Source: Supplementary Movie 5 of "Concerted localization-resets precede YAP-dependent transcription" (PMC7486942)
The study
YAP is a transcriptional regulator that can move between cytoplasm and nucleus. The authors tag the cell's own YAP gene with eGFP by CRISPR knock-in, film living cells, and ask how YAP's location changes under different signals and how this relates to the transcription of its target genes.

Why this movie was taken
It is a test in which one change in the medium is made and YAP is followed in individual cells. MCF10A cells (non-transformed human breast epithelium) carrying YAP-eGFP were grown for 3 days, then kept 20 h in DMEM/F12 without supplements, then given serum-containing medium. Single panel, live fluorescence imaging; the grey signal is taken to be YAP-eGFP (brighter means more YAP), as no channel label is printed. The printed label reads "serum starved" at the start and later gives minutes, ending at 225 min. Frame interval and scale are not stated for this movie, and there is no scale bar.

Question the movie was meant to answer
Does the distribution of YAP between nucleus and cytoplasm change after serum is returned, on what timescale, and do individual cells behave alike or differently?

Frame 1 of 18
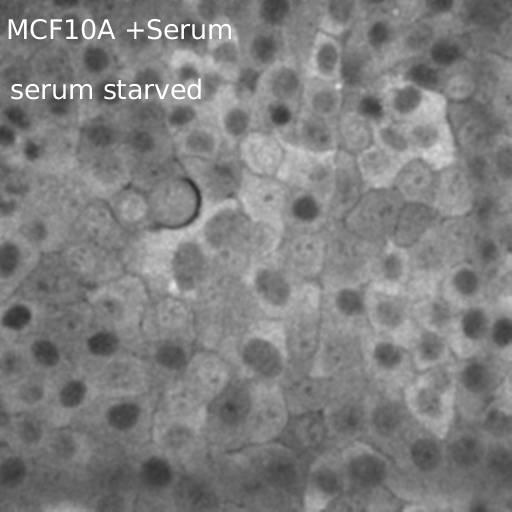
These MCF10A cells form a confluent epithelial sheet, and starvation plus crowding is probably holding much of their YAP out of the nucleus. Many nuclei stand out as dark discs in brighter cytoplasm, so YAP-eGFP is depleted there. The state is not uniform: other nuclei nearly match their cytoplasm and are recognisable mainly by small dark spots, probably nucleoli that exclude YAP, and only a few look as bright as their surroundings or slightly brighter. Total YAP also differs between neighbours, so the nuclear-to-cytoplasmic ratio within each cell is the useful readout. Out-of-focus cytoplasm above and below a nucleus could make exclusion look weaker than it is.

From other work, YAP shuttles continuously between the compartments. LATS1/2 kinases of the Hippo pathway phosphorylate it, favouring 14-3-3 binding and cytoplasmic retention; less phosphorylated YAP accumulates in the nucleus and works with TEAD factors to drive genes such as CTGF and CYR61. Serum lipids, LPA and S1P, act through G-protein-coupled receptors, Rho and actin to restrain LATS. Returning serum therefore tests whether this signal can shift YAP into nuclei despite dense cell contacts, how fast, and whether cells starting from such different states respond together. This frame is the baseline.

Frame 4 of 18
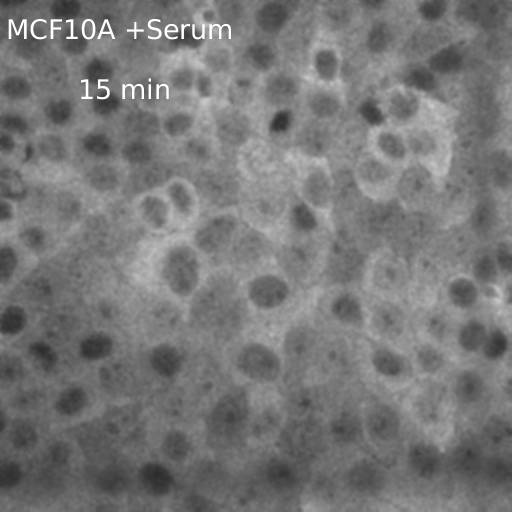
Fifteen minutes after serum return, YAP has not visibly moved into the nuclei. Most recognisable nuclei remain darker than their cytoplasm, including the strongly depleted ones along the edges of the field, so retention and export still outweigh net import. Serum receptors could already be signalling, but any release of YAP from LATS control is either too small to see or has not yet shifted the balance. In other work, serum or LPA lowers YAP phosphorylation within tens of minutes to an hour, and dense contacts can blunt that response.

Several nuclei now look more sharply excluded, but the thin dark cell borders have faded, suggesting a changed focal plane, so I would not call this YAP export. Where one large and one small rounded profile lay, two adjacent cells now have YAP-poor oval nuclei within bright cytoplasm. They could be daughters of a recent division or cells settling or coming into focus; no chromosome separation is visible.

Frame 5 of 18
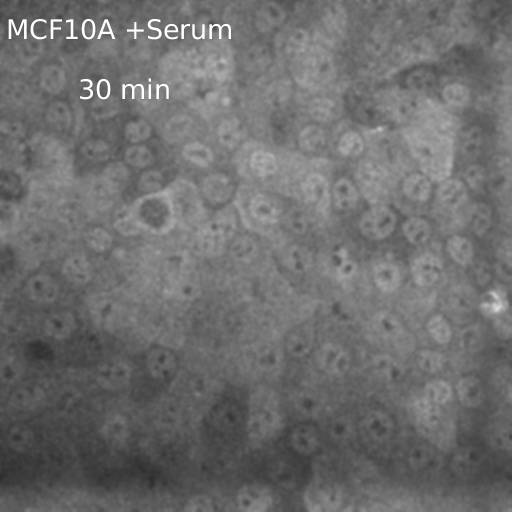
Between 15 and 30 min after serum return, YAP moves into the nuclei of most cells, so net import now outweighs export and retention. Across the sheet, nuclei that were dark discs now match or exceed their cytoplasm, and the YAP-filled nucleoplasm outlines dark, probably nucleolar spots. One large central nucleus rises from about 0.7 of its cytoplasm to near equality. The focal plane also seems to have shifted, but blur alone would not make nuclei brighter than their surroundings. Such a fast swing points to existing YAP redistributing rather than new synthesis. Serum signalling through Rho and actin has probably quietened LATS, letting YAP lose phosphate; in fibroblasts, phosphorylation acts mainly by speeding YAP's export, which takes seconds to minutes [PMC6035388].

Dense contacts have therefore not blocked the response, and the 15 min frame looks like a lag before a fairly synchronous switch. The switch is not universal: at least two cells, one probably from the earlier adjacent pair and one near the left margin that was already strongly excluded at baseline, keep sharply YAP-poor nuclei (about 0.7-0.8 of cytoplasm) while their neighbours have filled. They may be slower, or in a different mechanical or cell-cycle state. Target-gene transcription is not visible here.

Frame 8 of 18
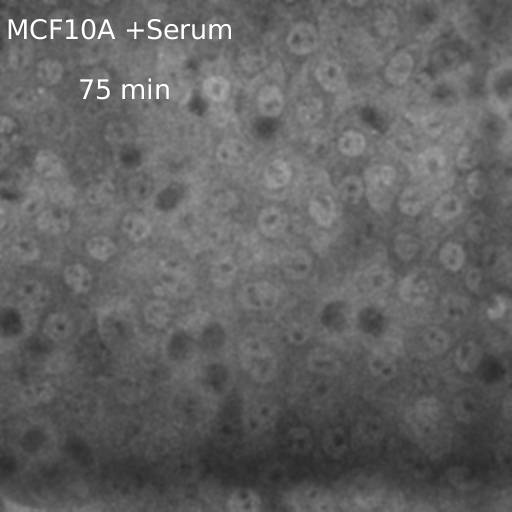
Most cells hold YAP in their nuclei from 30 to 75 min, so the serum response is sustained rather than a brief pulse. Nuclear enrichment becomes clearer and more widespread by 45 min and is still evident at 60. By 75 min many nuclei remain YAP-rich around their dark spots, but contrast has weakened, especially in the lower part of the sheet. That may be early adaptation, with LATS recovering, or partly a focal change.

Some cells already appear to reverse. Two adjacent nuclei right of centre, YAP-poor at 15 min, have refilled to roughly 0.9-0.95 of their cytoplasm by 45 min, one with a bright rim around its nucleolar spot. By 60 min YAP-poor discs occupy the same two places at about 0.8, and one deepens to about 0.75 at 75 min. This looks like renewed net export within a quarter of an hour while nearby nuclei stay filled, although a cell at another height moving into view cannot be excluded without a nuclear marker. Other YAP-poor discs that multiply in the lower sheet may have the same origin. The two earlier non-responders keep YAP-poor nuclei to 60 min and apparently to 75, although the first loses its bright cytoplasmic rim, so their difference looks more lasting than a short delay.

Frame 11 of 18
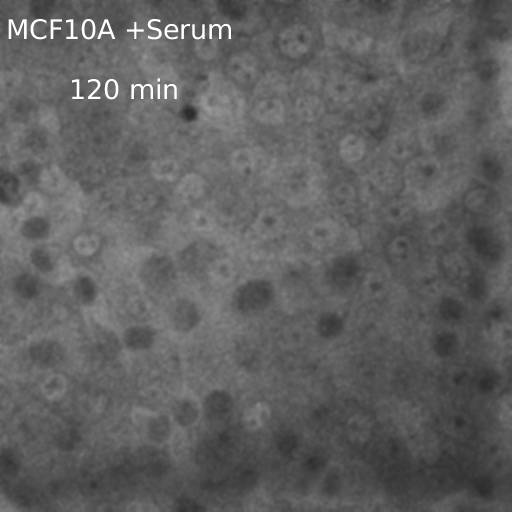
The nuclear YAP response is now waning: between 75 and 120 min, net movement in many cells probably shifts back toward export and cytoplasmic retention. YAP-filled nuclei are still common at 90 min, fewer at 105, and by 120 many in the upper sheet only match their cytoplasm, recognisable mainly by dark nucleolar spots. This decline is less synchronous than the switch-on. A few cells, including one toward the upper right that holds about 1.2 times its cytoplasmic YAP, keep YAP-rich nuclei throughout, so neighbours differ in how long they respond.

YAP-poor discs multiply, especially in the lower sheet and along one side, and some are probably nuclei that have re-excluded YAP. The clearest is a large central nucleus: slightly YAP-rich at 75 min (about 1.1 of cytoplasm), just below equality at 90, and a dark oval of the same size and place by 105 and 120 (about 0.7), back to its starved level. A smaller nucleus on the right darkens in place over the same period. Many other discs emerge where I cannot trace a filled nucleus, and a focal shift could reveal some, so their number is not a measure of export.

Adaptation probably reflects receptor desensitisation, loss of serum lipids or recovering LATS activity. In other work YAP and TEAD also induce YAP's inhibitor LATS2 [PMC5029684], but this movie cannot show that feedback.

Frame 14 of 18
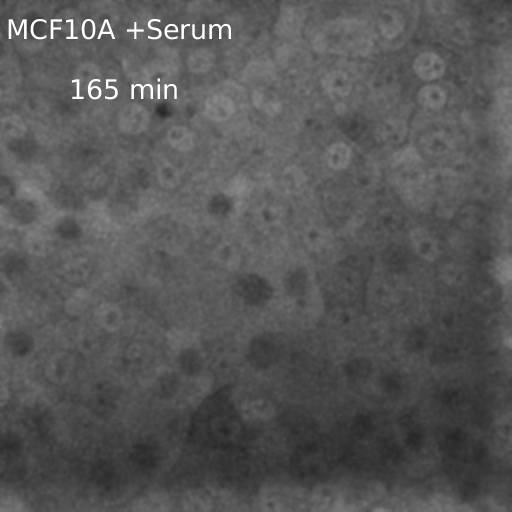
Rather than the whole sheet returning to the starved state, many cells hold or regain nuclear YAP between 120 and 165 min. In the upper sheet, YAP-rich nuclei with dark nucleolar spots are again clear at 150 and 165 min, including a neighbouring pair toward the upper right that becomes distinct by 150. The long-filled nucleus nearby dips from about 1.2 to 1.07 of its cytoplasm at 150 and partly recovers by 165. Import and export may therefore be fluctuating cell by cell, although focal shifts probably contributed to the fading at 120.

The lower sheet shows fewer YAP-filled nuclei, but one there stays YAP-rich throughout. Beside it, a cell with less total YAP becomes sharply bounded by 150 min; its place was already about 20% dimmer than its neighbours before that, so it has come into view rather than lost YAP. Differences in abundance coexist with differences in localization.

The large central nucleus that re-excluded YAP stays at 0.7-0.8 of its cytoplasm through 165 min, so exclusion is held there while others fill. Several other YAP-poor discs vanish by 135 min with no filled nucleus clearly taking their place, while new ones appear; cells shifting through focus could explain that turnover. Continued serum signalling probably sustains the nuclear pool, unevenly across the sheet.

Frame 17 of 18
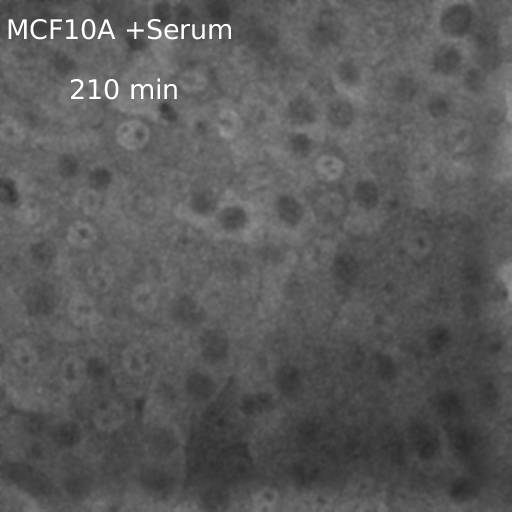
The nuclear YAP response is becoming more uneven, with a filled state persisting in some cells while it is lost from view in others. Two YAP-rich nuclei in the upper left and centre persist from 165 to 210 min, so LATS is probably still restrained there. The upper-right pair fades, one nucleus by 180 min and the other by 195, and YAP-poor discs multiply across that part of the sheet by 210. This could be renewed export, but I cannot trace either nucleus into a disc, and a focal shift could swap which cells are seen.

The long-filled nucleus right of centre nearly matches its cytoplasm at 195 min (about 1.04), then looks YAP-rich again at 210 (about 1.16). One such dip could be fluctuating shuttling or focus. YAP-filled nuclei also become clearer in the lower left by 210, arguing against a sheet-wide return to starvation.

Another central YAP-poor disc persists throughout at about 0.7 of the bright cytoplasm around it. It matches the starved nuclei in depth, so it is probably a nucleus stably excluding YAP.

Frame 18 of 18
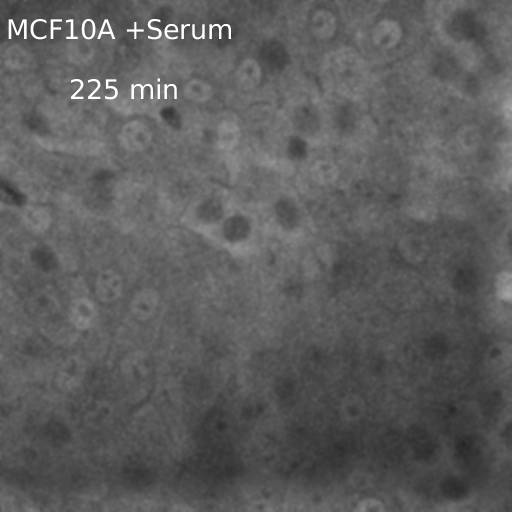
Nuclear YAP outlasts the movie in many cells: at 225 min, nearly four hours after serum return, they still concentrate it in their nuclei. The upper-left nucleus remains YAP-rich, though with weaker contrast, and the central one stays filled. YAP-rich nuclei with dark nucleolar spots also become distinct along the top of the sheet and sharpen at mid-left. Meanwhile another central nucleus fades toward its cytoplasm, and a bright one at mid-left is lost from view. Many lower YAP-poor discs and the edges of the low-YAP cell blur together, so a focal shift probably explains much of this exchange.

The central YAP-poor disc and its neighbour persist within bright cytoplasm, supporting stable exclusion if these are nuclei. Overall, the movie shows a short lag, a fairly synchronous entry by 30 min, then divergence: some nuclei stay filled while others, such as the large central one, apparently empty again after about an hour. Serum probably keeps LATS restrained where YAP stays nuclear, while local tension, contacts or cell-cycle state may set each cell's balance. Whether target genes follow cannot be seen here.

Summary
YAP shuttles between cytoplasm and nucleus. In other work, LATS phosphorylation favours cytoplasmic localization, and in fibroblasts does so largely by speeding export [PMC6035388]; serum lipids acting through G proteins and Rho relieve it [PMC6563442]. In these crowded, starved MCF10A cells, many nuclei excluded YAP, but others nearly matched their cytoplasm. Fifteen minutes after serum return, most recognisable nuclei were still YAP-poor. By 30 min most had filled, with dark, probably nucleolar, spots left inside. This speed favours redistribution of existing YAP over new synthesis. Enrichment was clear at 45-60 min. From 60 to 120 min some nuclei apparently re-excluded YAP: a large central one went from about 0.7 of its cytoplasm at 15 min to 1.0 at 30 and 1.1 at 75, then back to 0.7 by 105, where it stayed until at least 165 min. Other nuclei stayed filled for two hours or more, and YAP-rich nuclei were again distinct at 150-165 min. By 225 min filled nuclei persisted beside YAP-poor discs, so the response had become a mosaic rather than a clean return to starvation. Serum probably overrides contact inhibition quickly, after which each cell's tension, contacts or cycle state may set its balance. LATS, Rho and phosphorylation were not imaged; in ovarian cancer cells LPA acts through Rho and a phosphatase without inhibiting LATS [PMC3655373], so LATS is not the only possible route. Focal shifts exaggerate some of the later changes.

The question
Largely answered for the onset, partly for what follows. YAP does shift into nuclei after serum return: frame 1 (starved) and frame 4 (15 min) show mainly exclusion or near-equality, and frame 5 (30 min) shows widespread filling. Entry therefore becomes visible between 15 and 30 min and is fairly synchronous, although at least two cells in frame 5 keep YAP-poor nuclei. Later behaviour is heterogeneous (frames 7 to 18): some nuclei apparently empty again within 30-75 min of filling, while others stay enriched. How many truly adapt remains unclear, because cells move, the focal plane shifts and there is no nuclear marker. The starved state is a single image shown three times, so spontaneous changes before serum cannot be judged. They matter: in the paper's Supplementary Movie 3, which labels no treatment, an outlined MCF10A nucleus stays YAP-rich for hours and then loses YAP within about an hour. Late cell-by-cell changes here need not be caused by serum. No serum-free medium change is shown, so handling or fresh medium could contribute to the onset. Transcription is not visible.

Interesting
First, YAP-poor discs reappear among filled nuclei. At least a few seem to be nuclei that re-excluded YAP, since they occupy the same places as previously filled nuclei; others could be cells of another layer or vacuoles. I am fairly confident for the large central nucleus and moderately so for the adjacent pair at 60 min. Confocal stacks with a nuclear marker would decide, and could show whether an unstimulated sheet does the same.

Second, the low-YAP cell that sharpens at 150 min was probably there all along: its place is about 15-25% dimmer than its neighbours from baseline to 225 min. This suggests stable differences in YAP abundance, separate from localization. I am moderately sure it is the same cell. Tracking with a cytoplasmic reference protein, then staining YAP, would test it.

Third, one of the 30 min non-responders lies near the rounded profile seen at baseline; the other, near the left margin, was strongly excluded from the start. The first might have recently divided, or either might be under low tension, and so resist serum. My confidence is low, as no division was seen. A histone marker and cell-cycle reporter, filmed before serum return, would show whether recent mitosis predicts failure to respond. Actin is worth testing too: in Supplementary Movie 1, latrunculin B leaves most MCF10A nuclei YAP-poor within about 90 min.

